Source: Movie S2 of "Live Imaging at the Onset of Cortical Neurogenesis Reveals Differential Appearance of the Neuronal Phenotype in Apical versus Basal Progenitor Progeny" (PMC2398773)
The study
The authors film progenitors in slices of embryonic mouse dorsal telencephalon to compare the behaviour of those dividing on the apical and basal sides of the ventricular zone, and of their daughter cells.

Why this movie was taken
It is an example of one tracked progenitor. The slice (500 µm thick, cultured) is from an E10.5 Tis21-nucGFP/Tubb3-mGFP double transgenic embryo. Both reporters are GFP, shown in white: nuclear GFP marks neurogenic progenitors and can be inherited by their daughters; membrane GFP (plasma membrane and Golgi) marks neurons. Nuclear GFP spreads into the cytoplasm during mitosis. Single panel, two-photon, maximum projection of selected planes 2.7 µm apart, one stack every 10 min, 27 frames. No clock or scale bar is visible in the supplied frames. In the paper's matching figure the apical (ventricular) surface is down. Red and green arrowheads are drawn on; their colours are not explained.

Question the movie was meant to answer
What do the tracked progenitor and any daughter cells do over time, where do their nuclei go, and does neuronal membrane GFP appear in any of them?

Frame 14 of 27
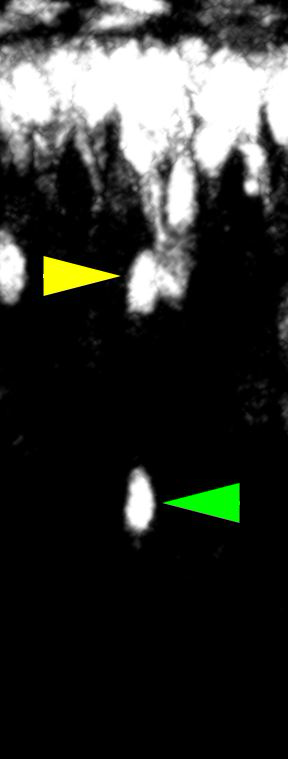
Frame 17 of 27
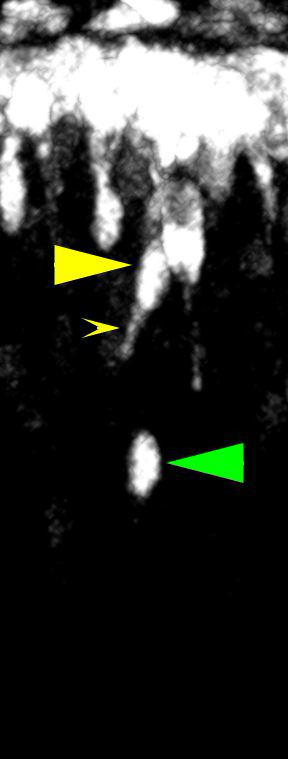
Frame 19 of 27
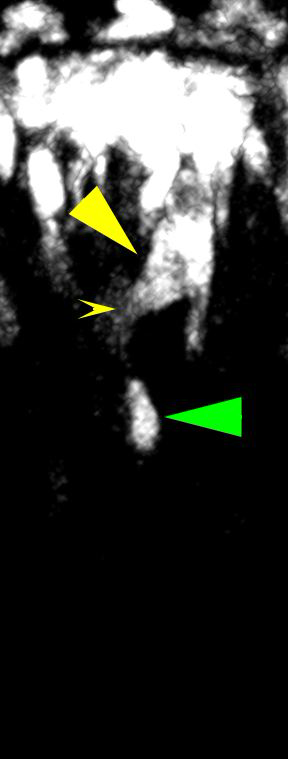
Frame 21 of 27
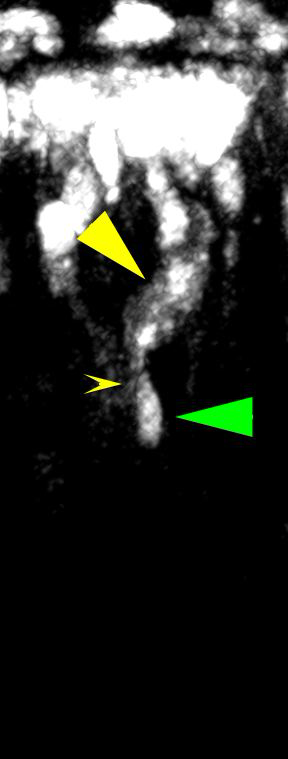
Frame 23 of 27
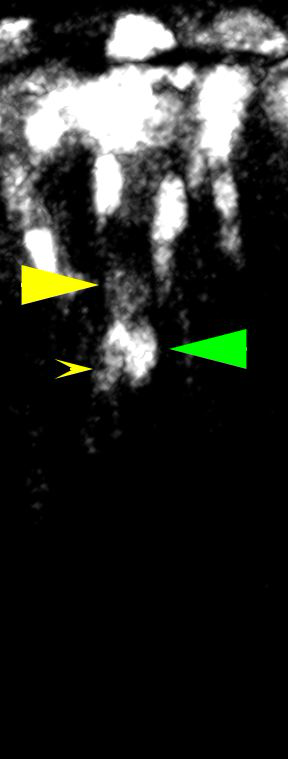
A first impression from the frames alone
The apical sister climbs back to its sibling along the line of the sibling's apical process. Frames: the sisters separate until about frame 14, then the apical nucleus climbs. The basal sister's apical process becomes clear at frame 17, points toward the climbing nucleus, and meets its tapered basal end in projection at frames 20-21. By frame 22 nucleus and process lie side by side. Inference: the returning nucleus may be guided by contact with the sibling's process, or both may follow the same radial track. The climb starts before the process is clearly visible, so the process need not be its cause. Chance convergence in a radially organised tissue is the simplest alternative.

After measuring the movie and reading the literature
Sister cells' apparent contact is unproven in depth
In one pair of sister cells the lower nucleus rises again and seems to meet its neuron sister's process, but it had made most of the climb before they met, and the published figure says the two cells lay in different sets of optical sections just before, so guidance by the sister is not supported.

The tests that would decide this, contact in depth and loss of the sister, cannot be run on these projections. What follows concerns one sister pair.

An apical progenitor divides below the ventricular surface. One daughter becomes a neuron; the other goes to the ventricle and returns. The first reader saw the returning nucleus meet the neuron's apical process and asked whether it is guided.

The return is real. The nucleus reaches row 502 at frame 14 and rises to 387 by frame 22. The pial gap moves the other way, so drift is not the cause. Process and nucleus touch in projection at frames 20-22.

The stated path is not supported for most of the climb. The nucleus centroid stays at x 139-149, while the process is 19 px to its left at frame 17 and 29 px at frame 18. By frame 20, when they first touch in projection, 89 of 115 px was done (109 of 136 px relative to the pial gap). 

Some measurements go the other way. In frame 20 the process end is only 11-15 px from the nucleus's upper part. That end leans toward the process in frames 19-21. The climb slows at these frames and then resumes. The process stub appears at frame 16, only one frame after the climb begins. These fit a late contact; they do not show one.

The source figure adds a caution that the movie omits. Fig. 4B has white lines at 150-170 min, because upper and lower parts are different sets of optical sections, and its legend says the neuron left the plane and was lost from 170 min. By my panel matching the lines cover frames 17-19, just before the touch. No seam was found in the pixels, so this rests on the legend. A faint strand above the nucleus at 180 min means contact in depth remains possible.

Sisters come closer again in 2 of 2 other informative movies, S1 and S3, and in 0 of 2 along a sibling's process. S1 is a basal-progenitor division, so it is only a loose comparison.

The path itself is published: the legend describes this down-then-up movement, and siblings moved basally at different speeds in 38 of 79 cases. Shinoda 2018 describes early and late sister departures without a sibling process. 

My reading: ordinary basal return of the lagging daughter. Sister guidance is unsupported, a shared radial track is untestable, and renewed contact is open. Measuring depth in the original stack at 170-220 min would decide whether they touch.

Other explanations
1. Shared radial track, about 13%. For: common axis after division, nearly constant x. Against: the neuron leaves the plane and its process lies 19-29 px to the side at frames 17-18. Untestable here, as the climber has no membrane label. It can coexist with ordinary return.
2. Guidance by the sibling's process, about 6%. For: projected touch at frames 20-22, upper end of nucleus leaning left, slowing then resumed climb, faint strand at 180 min. Against: most of the climb came earlier; different section sets at frames 17-19; 2 of 2 informative movies show re-approach without it.
3. Drift or compression, about 1%. Against: the pial gap moves opposite to the nucleus.
4. Misidentification after frame 22: possible, since the neuron and its Golgi overlap the green nucleus and the paper lost the neuron. It makes frames 23-24 unsafe but not the climb.

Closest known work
PMC2398773 (source, opened): the same cell and the same down-then-up path; makes no contact claim. PMC5931692 (Shinoda 2018, opened at passages): nearest other paper; sister nuclei leave the subapical space one after the other, process-inheriting sister first, with early basal movement helped by elasticity of neighbours; same leading/lagging pattern with no sibling process needed; differs in stage (E13 material) and in not studying reunion. Left as new after these: only the untested question of renewed sister contact. Search results only, not opened: PMC7822038 (radial glia process as guide), PMC7538155 and PMC2791877 (retinal interkinetic movement), PMC5702049 (sister separation in intestinal organoids). Seven searches returned no paper on return along a sibling's process; that is a limited search.

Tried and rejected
Drift as cause of the climb: rejected. Seam search for the different section sets: no clear full-width step, so depth separation rests on the published legend. Calling the contact an artefact: withdrawn, because contact in depth is neither shown nor excluded at frames 20-22. Correlation drift estimate: unreliable late (0.51-0.63 after frame 24). First pial detector failed after frame 15 and was replaced. S3 unmarked neighbour as a control: lineage unknown, suggestive only. Reunion rate against unrelated pairs: cannot be run on these movies.

